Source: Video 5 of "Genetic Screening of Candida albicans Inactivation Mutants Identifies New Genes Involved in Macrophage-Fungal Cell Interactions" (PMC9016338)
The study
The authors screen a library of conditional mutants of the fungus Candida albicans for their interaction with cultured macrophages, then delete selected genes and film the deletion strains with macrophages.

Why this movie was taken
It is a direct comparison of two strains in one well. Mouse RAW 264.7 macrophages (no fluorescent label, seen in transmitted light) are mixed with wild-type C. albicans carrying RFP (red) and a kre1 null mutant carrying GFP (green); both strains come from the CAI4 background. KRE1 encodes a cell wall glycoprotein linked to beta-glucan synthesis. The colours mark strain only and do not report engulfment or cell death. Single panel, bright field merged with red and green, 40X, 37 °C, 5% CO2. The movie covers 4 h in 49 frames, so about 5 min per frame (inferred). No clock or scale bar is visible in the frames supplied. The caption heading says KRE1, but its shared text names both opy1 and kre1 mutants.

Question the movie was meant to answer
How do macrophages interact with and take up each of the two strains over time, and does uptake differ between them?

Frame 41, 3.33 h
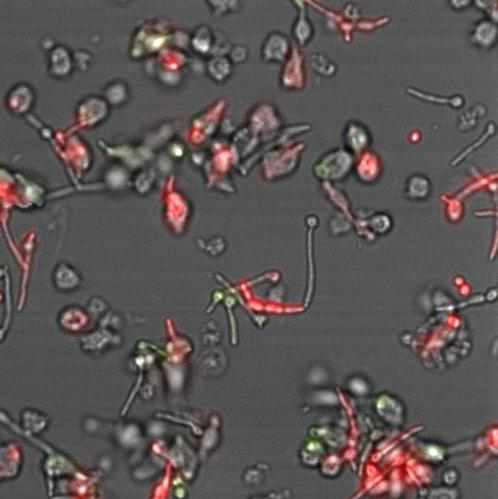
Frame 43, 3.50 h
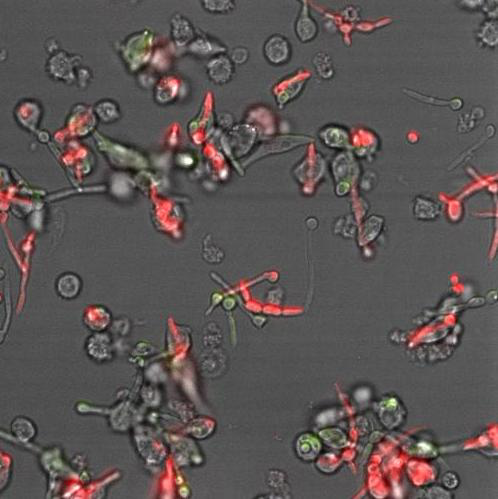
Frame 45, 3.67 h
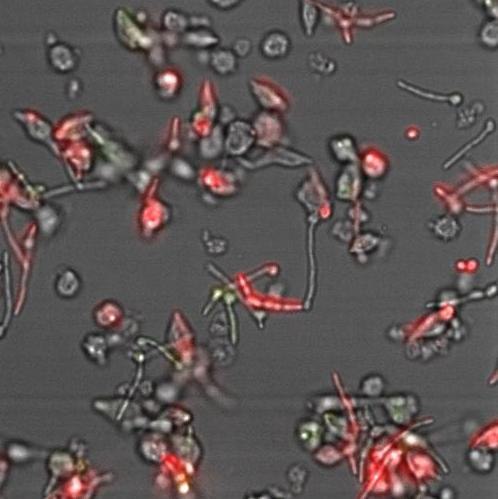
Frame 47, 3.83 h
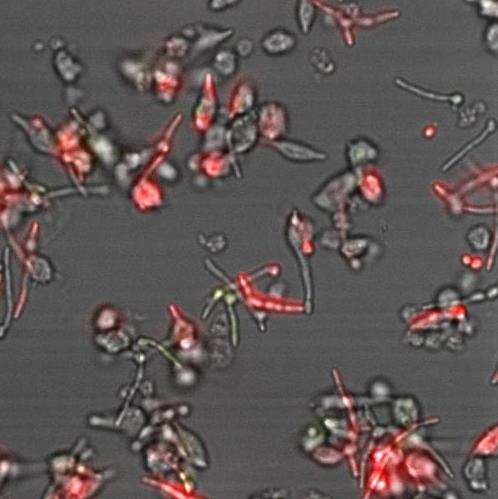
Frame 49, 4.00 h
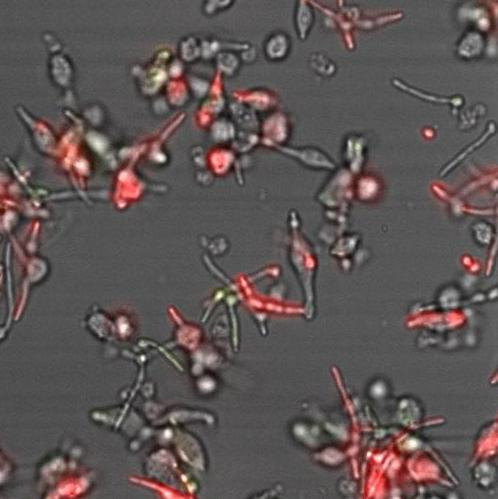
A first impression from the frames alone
A laden macrophage advances along a kre1 filament as an apparent open sleeve, with both filament ends exposed. Seen: the macrophage touches the filament head at about 3.58 h. It then moves down the shaft through 3.75, 3.83 and 4.00 h while still carrying RFP cargo. The far tip stays in place, and a yeast-sized body appears behind the macrophage. Inference: the cell may ensheathe the filament as a travelling tube rather than close a cup, or it may simply crawl over the filament as a track. Either would differ from reeling in or folding the cargo. Unmodified RAW 264.7 cells have little Dectin-1, so a stable cuff is not the obvious expectation.

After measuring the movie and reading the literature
Macrophage probably swallows a long filament lengthwise
In one event, a macrophage already carrying one fungal cell meets the round end of a long filament and shifts down it over about 20 minutes, most simply read as ordinary lengthwise swallowing of something too long to fit; whether it truly wraps the filament, as an open tube or otherwise, was not tested.

The deciding test cannot be run: there is no outside-only wall stain, membrane label or z-stack, so whether the macrophage encloses this filament is untested. What follows rests on one event over six frames.

At about 3.6 h a macrophage already holding a wild-type (red) germ tube meets the round mother cell of a long kre1 filament. The filament drifted in showing GFP, which had faded to nothing on display by frame 33, and lay with its tip against a red wild-type chain.

The movement is real. The red cargo descends about 47 pixels in about 20 min relative to a static chain, while frame jitter is below 5 pixels. Cargo is a proxy for the cell, whose outline moves down by eye as well. The filament tip is not reeled in, and no folding is visible.

The trailing body is probably the kre1 mother cell: yeast-sized, low in RFP, and 94-95 pixels from the tip, near the 85-89 pixels between head and tip before entry. One measurement cuts the other way. The older wild-type hypha was about 46 pixels long by eye and the body is up to 40 pixels from its red yeast end, so that hypha could account for the spike, less easily for the body.

'Both ends exposed' goes further than the pixels. The head is within the macrophage outline at frame 46, then at its rear pole, then in a narrow protrusion at frame 49. A covering membrane would look the same. Attempts to measure a sleeve edge failed, and frames 43 and 48 lie in another focal plane.

The simplest account is unfinished, yeast-end-first engulfment of something too long. Crawling alongside is possible; an open tube is possible but not needed.

Of three other RAW movies in which hand-picked events were followed, one (Video 4, wild type) shows a macrophage body shifting along a hypha, and there it goes back and forth. Spindle postures without tracked travel occur with kre1 alone and wild type alone. One head-bound macrophage in Video 8 does not advance. No encounter rate was counted.

The source paper's Fig. 5, Supplementary Fig. 2 and the text read count uptake and mention stretched membranes, not this event. The nearest paper opened already films partial engulfment with stretching and membrane retraction along hyphae; yeast-end-on uptake and open tubular phagosomes are also published. Those cuffs are rare in untransfected RAW cells unless hyphae are serum-opsonised, so low Dectin-1 does not exclude one. What remains new is one further example.

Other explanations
(1) Crawling over or beside the filament as a track, without engulfment (about 15%). For: nothing in 2D proves wrapping; at f48 the filament seems to follow the left cell edge; the back-and-forth cell in Video 4 fits movement on a track. Against: the head lies within the outline, then in a tapered rear pole continuous with it. (2) Travelling sleeve open at both ends (about 7%). For: trailing body and tip both visible at f49; the Video 4 cell with shaft visible on both sides. Against: the head enters the outline first; bare wall at the rear is not shown; the Video 4 stalk may be membrane-covered or part of a hypha shared by two cells. (3) The trailing body is the end of the older wild-type cargo (about 8% as the whole explanation; quite possible for the spike alone). For: the RFP hypha at f43 spans the cell and is about 46 px long, and the blob-to-body distance at f49 is 39.7 px. Against: R-B 27, 25 and 2 at the body and a yeast-like round shape. (4) Drift, splice or focus artefact: rejected for the movement (jitter below 5 px against 47 px); focus does alter shaft thickness.

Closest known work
Nearest: PMC3430864 (Bain 2012, opened): J774.1 cells; a hypha left exposed by one macrophage is engulfed by a second, with extensive stretching, then membrane retraction from the growing hypha, no lysis. Same: viable partial engulfment, stretching, membrane moving along a hypha. Differs: cell line, strain, entry not at the mother cell. What is left as new: only one example in RAW cells with a kre1 filament, older wild-type cargo retained, and the mother cell ending at the rear. PMC3305454 (Lewis 2012, passages read): hyphae taken yeast-end-on, tip-on, side-on or at an angle; yeast-end-on faster than hyphal-end-on; impaired above 20 um. Differs: J774.1, timed uptake. PMC5897098 (Maxson 2018, passages read): open tubular frustrated phagosomes with a stable actin cuff, mainly RAW-Dectin1; untransfected RAW rarely form cuffs unless hyphae are serum-opsonised. Differs: labelled cuffs; in the passages read, the cuff is at a neck, not a travelling tube. PMC8053999 (Bain 2021, one passage, a check, and abstract): folding; none seen here. PMC3694848 (abstract only): cuff regions around hyphae.

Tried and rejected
Shaft-width and local-texture segmentation to find a sleeve edge: failed, because neighbouring cells, search-window limits and focus dominate; no conclusion drawn from it. Automatic ridge length: fails in f35 and f43, and includes the macrophage after contact. GFP to locate the head at f44-49: uninformative, display signal already about 0. Searches for tubular cups and for crawling along hyphae gave no closer match; not proof of absence. Splicing was checked only by frame difference (15.0-16.7 throughout f39-49, no outlier).

